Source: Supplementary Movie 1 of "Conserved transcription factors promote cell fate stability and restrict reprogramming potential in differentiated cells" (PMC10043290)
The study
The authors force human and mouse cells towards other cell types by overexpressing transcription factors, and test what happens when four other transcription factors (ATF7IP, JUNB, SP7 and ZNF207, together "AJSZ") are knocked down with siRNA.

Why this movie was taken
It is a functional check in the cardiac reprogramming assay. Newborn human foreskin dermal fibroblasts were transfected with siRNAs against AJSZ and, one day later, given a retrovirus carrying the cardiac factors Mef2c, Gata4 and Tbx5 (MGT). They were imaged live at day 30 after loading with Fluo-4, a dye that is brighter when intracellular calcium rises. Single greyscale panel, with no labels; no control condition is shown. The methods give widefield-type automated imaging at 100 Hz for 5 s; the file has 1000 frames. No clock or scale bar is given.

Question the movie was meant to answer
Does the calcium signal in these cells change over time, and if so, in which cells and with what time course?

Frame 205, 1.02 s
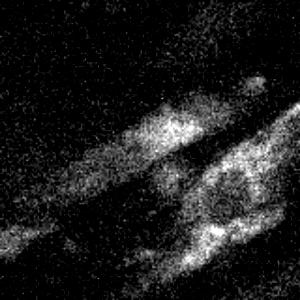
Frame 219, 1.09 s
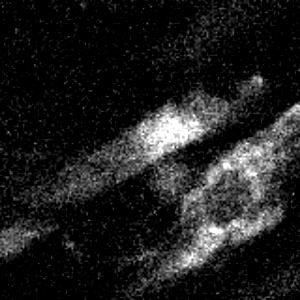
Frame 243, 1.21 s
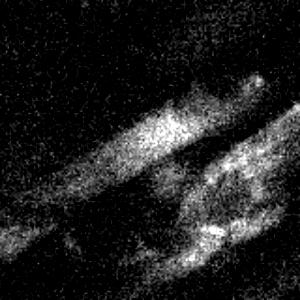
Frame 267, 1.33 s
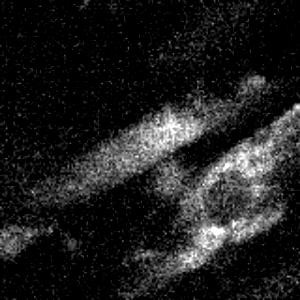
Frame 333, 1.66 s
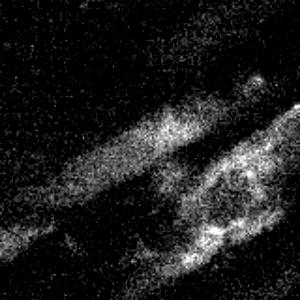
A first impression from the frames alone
Calcium events start at two different places in one cell, apparently in turn: centre, flank, centre, flank. Seen: the second rise (from about 0.9 s) and the fourth (steep from about 3.86 s) begin in or beside the centre. The third (about 2.3 s) begins as a flash on the outer flank of the shorter arm and reaches the centre later, and the fifth (about 4.75 s) probably does the same. The flank had already brightened near 3.6 s, so the fourth may not be purely central. Established: a well-coupled cardiomyocyte rises almost everywhere at once after depolarisation, whereas spontaneous calcium waves can start at different release sites. Inference: this partly reprogrammed cell may hold two competing excitable sites, with the one that recovers first triggering the cell. That would be local store-driven activity rather than one membrane pacemaker. Four starts are too few to show true alternation.

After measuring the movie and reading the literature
Calcium rises start in different places
In one fibroblast pushed towards a heart-muscle fate, one of the four calcium rises whose start was filmed began broadly around the middle, two clearly began at a small spot on the cell's edge that lit up at about 2.3 s and stayed brighter, and one could not be settled.

The movie shows one spindle cell whose calcium rises about every 1-1.5 s beside a steady neighbour. I asked whether its events begin at two places, and in turn. The limits come first: one cell, four visible starts, no voltage signal, no drugs, and no second movie of reprogrammed fibroblasts.

Two kinds of start are real. Event 2 begins in a broad zone at and just right of the centre, with the flank 0.04-0.07 s behind; noise ranges exclude zero only at 40-50% of the rise. Event 3 begins with a flash on the outer flank of the short arm and reaches the centre 0.10-0.18 s later. Event 5 does the same with 0.12-0.20 s. For these two the order held for every baseline and threshold tried, and the flank was earliest among boxes tiled over the cell. One test was weaker: straight-line fits gave overlapping onsets for flank and centre in event 3.

Event 4 is undecided. The flank crosses first in every setting, but the lead varies from 0.20 to 0.60 s with the baseline, and relative maps show the steep rise at the centre. So the count is one central, two flank, one open. This does not establish alternation, nor does it prove that the flank took over completely.

The clearest change is at the flank. The site was quiet before about 2.2 s (z at most 1.1), gave the strongest local pulse of the whole movie at 2.35 s (z 10.8), and its strip stayed at 108-115 grey levels against 78 before. Later pulses at the same spot are weaker, and negative swings there are as large, so I do not rest on them. Flank pulses precede all three later events, but chance gives that in 6.9% of circular shifts. Movement and splicing are unlikely.

The best reading is an edge site that switched on and set off at least events 3 and 5. That it is the cause, and that stores supply the calcium, is inferred. Local membrane entry or a thin overlapping cell process remains possible.

The paper uses the movie to say calcium handling is present and plots whole-cell traces; Fig. 2 has no calcium data. Repeating edge sites and edge-first transients are known in iPSC-derived heart cells. The remaining novelty is a change of start place in one reprogrammed fibroblast. Minutes-long recordings with a voltage dye and channel blockers would decide.

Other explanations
1. Two sites taking turns (the first reader). For: events 2, 3 and 5 fit, and event 4 is steepest at the centre. Against: the flank is first in event 4 in every setting tried; its calcium stayed raised; four starts cannot show a rule. About 15%.

2. A thin process of another cell along the upper edge, with its own calcium rise. For: the raised strip is narrow and sharp-ended. Against: that edge also rose with the cell in event 2 and no separate outline is seen. Not excludable in widefield. About 20%.

3. Local membrane entry, injury or light damage at the edge, not store release. For: abrupt and lasting rise. Against: the rest of the cell kept its rhythm. Untested without drugs. About 20%, overlapping the main explanation.

4. Movement or focus change. For: the intensity-defined upper edge shifts by a few pixels in the short arm. Against: no balancing dimming, still neighbour. About 5%.

5. One depolarisation with fixed local delays. Against: the order changes between event 2 and events 3 and 5. It could hold for event 2. About 10%.

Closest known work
Nearest, opened: PMC3567046. Human iPSC-derived cardiomyocytes show sparks recurring at the same site, and transients that begin at the cell edge with a 46 ms mean delay to the centre. Same: a fixed repeating site and edge-first rises in immature human cardiac-type cells. Differs: the sparks were not associated with whole-cell transients or waves, and the cells are not reprogrammed fibroblasts. Left as new: one reprogrammed fibroblast in which the start place changed from centre to edge within 5 s.

Also opened (passages only): PMC6107030, atrial models with release arising where RyR2 is dense; PMC3069979, hiPSC-CM transients needing L-type entry, RyR and IP3R stores; PMC5223186, human dermal fibroblasts made cardiac-like with calcium transients; PMC10607246 and PMC3967686, no shift of start site in the passages read. Abstract only: PMC10844222, several pacemakers in anal sphincter muscle.

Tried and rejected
- Strict alternation: not shown.
- My earlier claim that the flank led all three later events: narrowed to 2 of 3, because event 4's timing depends on the baseline.
- Pulse-to-event link: chance 6.9% by circular shift, so not claimed.
- Relative maps alone: uncertain for event 4, as the flank had not returned to its old level.
- Straight-line onset fits: overlapping ranges for flank and centre in event 3 (2.27 [2.24-2.28] and 2.30 [2.25-2.34]) and weak flank in event 4, so they do not resolve those starts.
- Lagged correlation: inconsistent, too few cycles.
- Drift, splice, repeats, redistribution of dye: tested, not found. Saturation is mainly in the first frames.

